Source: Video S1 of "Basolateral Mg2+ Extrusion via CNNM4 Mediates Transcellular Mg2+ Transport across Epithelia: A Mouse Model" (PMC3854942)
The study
The authors investigate CNNM4, a membrane protein whose part in Mg2+ transport was unclear, using knockout mice and cultured cells.

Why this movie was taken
It is part of the functional tests in culture. HEK293 cells were transfected with CNNM4-FLAG; expressing cells are marked with asterisks (seen in the first frame, not the last), as confirmed by immunostaining after imaging. Unmarked cells in the field are presumably non-expressing. All cells were loaded with Magnesium Green, a fluorescent Mg2+ indicator (greyscale, brighter when intracellular Mg2+ is higher), in 40 mM Mg2+ buffer. The bath was then exchanged: phase 1, Mg2+-free with Na+; phase 2, 40 mM Mg2+; phase 3, Mg2+-free with Na+ replaced by NMDG; phase 4, Mg2+-free with Na+ restored. Phase labels appear in the frames. Single panel, widefield fluorescence; the methods give one image every 20 s, and the text about 10 min in total. No clock or scale bar is visible in the frames supplied.

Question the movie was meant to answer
Does intracellular Mg2+ signal change with each bath solution, and do marked and unmarked cells differ?

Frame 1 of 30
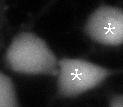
These HEK293 cells are set up to show whether CNNM4, a membrane protein, moves Mg2+ across the plasma membrane, and whether that movement needs external Na+. In animal cells generally, most Mg2+ is bound to ATP, ribosomes and other ligands, leaving roughly 0.5–1 mM free in the cytosol. Channels such as TRPM7 admit Mg2+, and the inside-negative membrane potential favours entry. Export therefore usually needs energy, which the inward Na+ gradient could supply through exchange. Removing bath Mg2+ will expose any efflux, and replacing Na+ with NMDG, a bulky cation that Na+ transporters generally cannot carry, will test whether Na+ drives it. Restoring Na+ in the same cells checks reversibility.

At the start, the cells appear well loaded: Magnesium Green fills the two CNNM4-FLAG cells and the unmarked cell abutting one of them, which serves as an internal control under the same bath. All are bright, as expected after loading in 40 mM Mg2+, so any export by CNNM4 has not visibly emptied its cells. The marked cells look slightly brighter, but this single-wavelength dye also reflects loading and cell thickness, so that does not establish higher Mg2+. Each cell's change from its own baseline will be the useful measure.

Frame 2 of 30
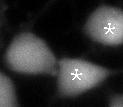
The cells hold their Mg2+ steady: Magnesium Green stays about as bright in both CNNM4-FLAG cells as before, and the unmarked neighbour is equally unchanged. With no phase label showing yet, the bath is probably still the 40 mM Mg2+ loading buffer, so this reads as the baseline.

A flat signal does not mean that transport is idle. In the expressing cells, any export through CNNM4 may be offset by entry from the Mg2+-rich bath, or high external Mg2+ may itself oppose export; the frames cannot separate these. The stability does argue against appreciable bleaching or dye leak over one interval, nominally 20 s, although slower losses could still build up. A rapid fall confined to marked cells after the bath changes would therefore be hard to blame on the dye alone.

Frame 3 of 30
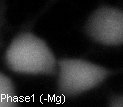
The CNNM4-FLAG cells begin losing free Mg2+ almost as soon as the bath becomes Mg2+-free. Within one interval, nominally 20 s, Magnesium Green dims clearly in both, more in the isolated cell than in the one touching the unmarked cell. That neighbour stays about as bright under the same solution, so bleaching, dye leak or the bath change alone cannot easily explain the loss. The marked cells keep their outlines, which argues against swelling or detachment.

Removing external Mg2+ stops entry and steepens the outward gradient, yet the unmarked cell barely responds, so its native exit routes must be slow. CNNM4 probably provides a fast exit, or activates one; because bound Mg2+ would partly refill the free pool, net export may exceed the visible fall. Unequal expression could explain why the two marked cells differ. Na+ is present, so exchange fits, but with virtually no Mg2+ outside a passive pathway could also release it.

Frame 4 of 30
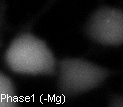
The CNNM4-FLAG cells keep losing free Mg2+, but the loss is now fastest in the cell touching the unmarked neighbour. Its Magnesium Green signal falls by about two fifths in one interval, leaving it dimmer than the isolated cell, which fades by nearly a fifth. This switch weakens my suggestion that expression level alone set the difference: a fixed ranking of transport rates would not obviously reverse. The bath may have been only partly exchanged at the last frame, or each cell's buffers and remaining gradient may shape its time course; the frames do not say which.

The unmarked neighbour stays nearly as bright beside a cell that is emptying, so its Mg2+ is held independently. That says little about gap junctions, because the bridge between the two cells is thinning as bath Mg2+ is withdrawn.

A second unmarked cell, mostly cut off by the field edge beyond the tip of the lower marked cell, behaves differently: it has lost about three fifths of its signal in two intervals, much like the marked cells. It may express CNNM4 without having been scored, so not every unmarked cell is a safe control. Na+ dependence is still untested.

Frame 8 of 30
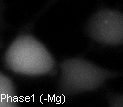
The CNNM4-FLAG cells continue to lose free Mg2+, but the fast phase is over. Over about 80 s their Magnesium Green signal creeps down by roughly another fifth, with little change by the last interval. The isolated cell dims slightly more and converges on the low level its counterpart reached earlier. This suggests that the earlier ranking reflected timing rather than very different end points.

The slowing probably means the free pool is nearly drained, with export now limited by low internal Mg2+ and by Mg2+ coming off ATP and other ligands. The dye may also be approaching its Mg2+-free fluorescence and hiding further loss, so a plateau need not mean transport has stopped.

The unmarked neighbour fades by only a few per cent while drawing in its outline, and one partly visible unmarked cell also stays fairly bright, so native export remains slow over minutes in these two. The other cut-off unmarked cell has levelled off as low, relative to its start, as the marked cell beside it, which fits an unscored expresser. Dye loss specific to the emptied cells is not fully excluded; recovery when Mg2+ returns would argue against it.

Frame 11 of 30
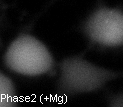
The isolated CNNM4-FLAG cell refills with free Mg2+ once 40 mM Mg2+ returns. Its Magnesium Green signal stays low to the end of phase 1, edges up as phase 2 begins, then rises steeply over the next interval, nominally 20 s. That reversal shows the cell kept its dye and an intact membrane, so its earlier dimming was largely Mg2+ loss.

The steep inward gradient and the inside-negative potential would drive entry, but the route is unclear. Mg2+ could enter through native channels such as TRPM7, or back through CNNM4, perhaps exchanging for Na+ gained during export. The unmarked neighbour stays bright and steady, but it was never emptied, so it cannot show how fast native entry would refill a depleted cell.

The other marked cell remains dim. The isolated cell also dimmed first in phase 1, so uneven bath exchange may explain the lag, though slower entry or stronger internal buffering is possible. For this second cell, dye loss is not yet excluded.

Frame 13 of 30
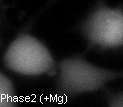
The second CNNM4-FLAG cell, which touches the unmarked neighbour, now begins refilling with free Mg2+. Its Magnesium Green signal edges up over one interval and rises more clearly over the next, though it stays well below its neighbour's. This answers much of my concern about dye loss: the cell still holds working indicator, so its phase 1 dimming was at least partly real Mg2+ loss.

Late bath exchange could delay the onset, but the rise so far is shallower than the isolated cell's one-interval jump. Entry may therefore be slower here, or ATP and other depleted ligands may be capturing more of the incoming Mg2+.

The isolated cell gains only a little more, so its fast refilling is over. In other work, TRPM7 is inhibited by internal Mg2+ and Mg-ATP; such feedback could brake entry, although a smaller gradient or dye saturation could contribute. The unmarked neighbour stays steady, showing no visible overload in 40 mM Mg2+.

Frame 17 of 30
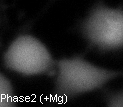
The CNNM4-FLAG cell touching the unmarked neighbour keeps refilling with free Mg2+, but increasingly slowly. Over about 80 s its Magnesium Green signal rises clearly in the first interval, then by smaller steps, reaching only about three fifths of its starting brightness. The isolated marked cell holds a plateau at about four fifths of its start. Both refills are therefore probably incomplete, though some dye loss could contribute.

A late solution change now explains little beyond the delayed onset: the slower cell lost much of its signal in one interval in phase 1, so its bath can change quickly. Its gradual recovery better fits slow net entry, with ATP and other depleted ligands taking up part of the influx. Fast loss but slow return could mean separate exit and entry routes, or one pathway working under unequal driving forces. Separate routes have support from other work: in HEK293 cells CNNM4 stimulates divalent cation entry through TRPM7, yet lowers Mg2+ without needing TRPM7 (PMC8726484).

The unmarked neighbour stays nearly steady. Both marked cells now have Mg2+ to lose, so the Na+-free step can test export, judged against each cell's current level.

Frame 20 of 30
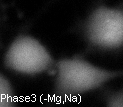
The CNNM4-FLAG cells do not lose Mg2+ signal in the first image after Mg2+ and Na+ removal, whereas phase 1 dimmed both by a third or more at once. Instead every cell brightens together: Magnesium Green, after creeping up in the cell touching the neighbour to the end of phase 2, jumps by about 15% there, by about a tenth in the isolated cell and by a few per cent in the unmarked neighbour. Their outlines contract at the same moment, by nearly a tenth in the neighbour, whose total signal barely changes. The solution swap has therefore probably shrunk or rounded the cells and concentrated the dye; this non-ratiometric indicator is known to be sensitive to osmolality (PMC5830416).

The larger jump in the marked cells could still include some Mg2+ gain. With some Mg2+ left outside, stopping Na+-dependent export would unmask entry: in other work, replacing Na+ with NMDG made CNNM4-expressing HEK293T cells gain Mg2+ through TRPM7 (PMC8726484). An exchanger running backward, or acidification from impaired Na+/H+ exchange releasing Mg2+ from ATP, is also possible. The absence of loss is an early hint that export needs external Na+, but bath exchange may be incomplete; a sustained signal would strengthen the case.

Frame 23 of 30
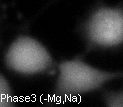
The CNNM4-FLAG cells retain their free Mg2+ without external Na+. Over nominally another 60 s, Magnesium Green shows no substantial fall in either cell, with at most a drift of a few per cent in the one touching the unmarked neighbour, which also holds steady. The cut-off unmarked cell that emptied in phase 1 keeps its signal too. In phase 1, an interval this long was enough to drain much of the signal, so delayed bath exchange is now a weaker explanation.

Both phases remove external Mg2+, yet rapid loss occurred only with Na+ present. This weakens the passive-leak idea and favours Na+-dependent export, probably Na+/Mg2+ exchange by CNNM4 or a transporter it activates. The earlier jump in brightness does not continue, as expected of a one-off change in cell volume or shape, or of Mg2+ entry that ended as the remaining bath Mg2+ washed away.

The isolated cell becomes slightly rounder and brighter, which could reflect greater thickness rather than Mg2+ gain. Exporter inactivation since phase 1, or inhibition by NMDG, remains possible. If efflux resumes promptly on restoring Na+, lasting inactivation would be unlikely, but NMDG leaves in the same step, so its inhibition would not be excluded.

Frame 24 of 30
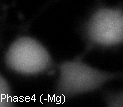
The CNNM4-FLAG cell touching the unmarked neighbour resumes losing free Mg2+ as soon as external Na+ returns. Its Magnesium Green signal drops by nearly a third in one interval, nominally 20 s, after holding through phase 3, while the neighbour stays steady. The cut-off unmarked cell, which also emptied in phase 1, falls by about a third at the same moment. Bath Mg2+ is absent in both phases, so a simple outward leak is hard to defend, and prompt recovery argues against lasting exporter inactivation. NMDG leaves as Na+ returns, however, so inhibition by NMDG is still possible. If the cells lost internal Na+ during phase 3, the returning inward Na+ gradient would be steeper than before, favouring fast Na+/Mg2+ exchange by CNNM4 or a transporter it activates.

The isolated marked cell begins to fade in the same interval, but only by about an eighth, although it led in both phases 1 and 2. A fixed order of bath exchange therefore no longer explains the lags; solution may arrive differently each time, or the cell's buffers may delay its visible loss.

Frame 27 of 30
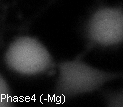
The more isolated CNNM4-FLAG cell has now clearly resumed Mg2+ export. Its Magnesium Green signal falls by about a tenth in each interval over nominally 60 s, by just over a quarter in all, while its outline barely changes. Both marked cells therefore lose Mg2+ again once Na+ is back, so the Na+ dependence is shared and reversible. The unmarked neighbour also dims, by about a tenth, having held through phase 3. That is too little to explain the marked cell's loss, but it may include slow native Na+-dependent export as well as some dye loss.

This cell's gradual decline contrasts with its prompt fall in phase 1. Late or partial Na+ arrival, or refilled ligands releasing Mg2+ as the free ion leaves, could slow it; its rounding in phase 3 might also have changed how bath solution reaches it. The other marked cell fades by smaller amounts after its initial drop, as in phase 1, consistent with a depleting pool or a dye near its floor.

Na+/Mg2+ exchange remains the best fit, but Na+ entry was not measured, and CNNM4 could still be activating another exchanger.

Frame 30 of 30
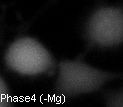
The more isolated CNNM4-FLAG cell is still exporting Mg2+, but its loss is slowing. Over nominally 60 s its Magnesium Green signal falls by about a fifth, against just over a quarter in the previous minute. The other marked cell dims by only about 7%, no faster than the unmarked neighbour, so it shows no further loss specific to expression. With almost no Mg2+ outside, the gradient should still favour exit, so the slowing probably reflects scarce internal Mg2+, release from ATP and other ligands, or the dye nearing its floor, rather than transport equilibrium.

The unmarked neighbour has now lost about a sixth of its signal since Na+ returned, after holding through phases 2 and 3. Steady bleaching would not show that timing. Slow native Na+-dependent export is one possibility, since HEK293 cells carry their own CNNM3 and CNNM4 (PMC8726484); dye leak or the cell flattening again are others. Part of the marked cells' late decline may share that cause.

Across the movie, the expressing cells empty with external Na+, refill with Mg2+, hold without Na+ and empty again when it returns. CNNM4 therefore probably confers Na+-dependent Mg2+ export, although these few cells cannot show whether it carries Mg2+ itself. In a polarised epithelium, such export could use the Na+ gradient maintained by Na+/K+-ATPase to pass absorbed Mg2+ toward the blood.

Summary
HEK293 cells hold much of their Mg2+ on ATP and other ligands, so free Mg2+ depends on buffering, entry and export. At the start, both CNNM4-FLAG cells and the unmarked neighbour are well loaded. In Mg2+-free, Na+-containing bath (by about 40 s, taking 20 s per frame), both marked cells lose Magnesium Green signal, mostly within a minute or so, and then level off about two thirds below their start. With 40 mM Mg2+ they partly refill: the cell apart from the neighbour rises steeply at about 200 s, the one beside it more slowly from about 220–240 s. From about 380 to 440 s, with neither Mg2+ nor Na+ outside, both hold their signal after a jump that all cells share as they contract. Na+ restoration at about 460 s restarts the loss, promptly in one cell and gradually in the other, until about 580 s. The neighbour changes by less than a tenth until Na+ is restored, then fades by about a sixth. CNNM4 probably confers Na+-dependent export, either by exchanging Na+ for Mg2+ itself or by activating an exchanger; which of these it does has been disputed (PMC5830416).

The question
The movie answers clearly for these cells. The two marked cells dim in phase 1 (frames 3–8), recover in phase 2 (frames 10–19, neither fully), hold in phase 3 (frames 20–23) and dim again in phase 4 (frames 24–30). The unmarked neighbour changes far less, so it differs from the marked cells. One cut-off unmarked cell, however, follows the marked pattern. The movie answers only partly how general or large the effect is: there are two marked cells and few controls, and the single-wavelength signal is uncalibrated and sensitive to cell shape. It does not show Na+ entry or whether CNNM4 itself carries Mg2+, and inhibition by NMDG is not excluded.

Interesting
1. A cut-off, unmarked cell beyond the tip of the lower marked cell loses about three fifths of its signal in two intervals of phase 1, recovers most of it in phase 2, holds in phase 3 and drops by a third when Na+ returns, in step with the marked cell beside it. The pattern is clear, and steady outline makes focus drift unlikely; it is probably an unscored CNNM4 expresser. Matching its trace to the immunostaining would test this.

2. The marked cell beside the neighbour empties quickly but refills slowly, and brightens by about 15% as Na+ is removed. Much of that jump is probably cell contraction concentrating the dye, because all cells brighten and shrink together. The excess could be Mg2+ entry unmasked when export stops: in other work, NMDG made CNNM4-expressing HEK293T cells gain Mg2+ through TRPM7 (PMC8726484). Confidence in that is low. TRPM7 block, a volume marker, Na+ and pH imaging, and an export-deficient CNNM4 would help.

3. The neighbour's contact with that cell thins over frames 3–4, leaving a small remnant later, so the movie says little about gap-junction coupling. Mg2+-free bath might loosen adhesion, but chance motility is equally likely. Membrane-labelled pairs and dye transfer, with and without bath Mg2+, would test both.

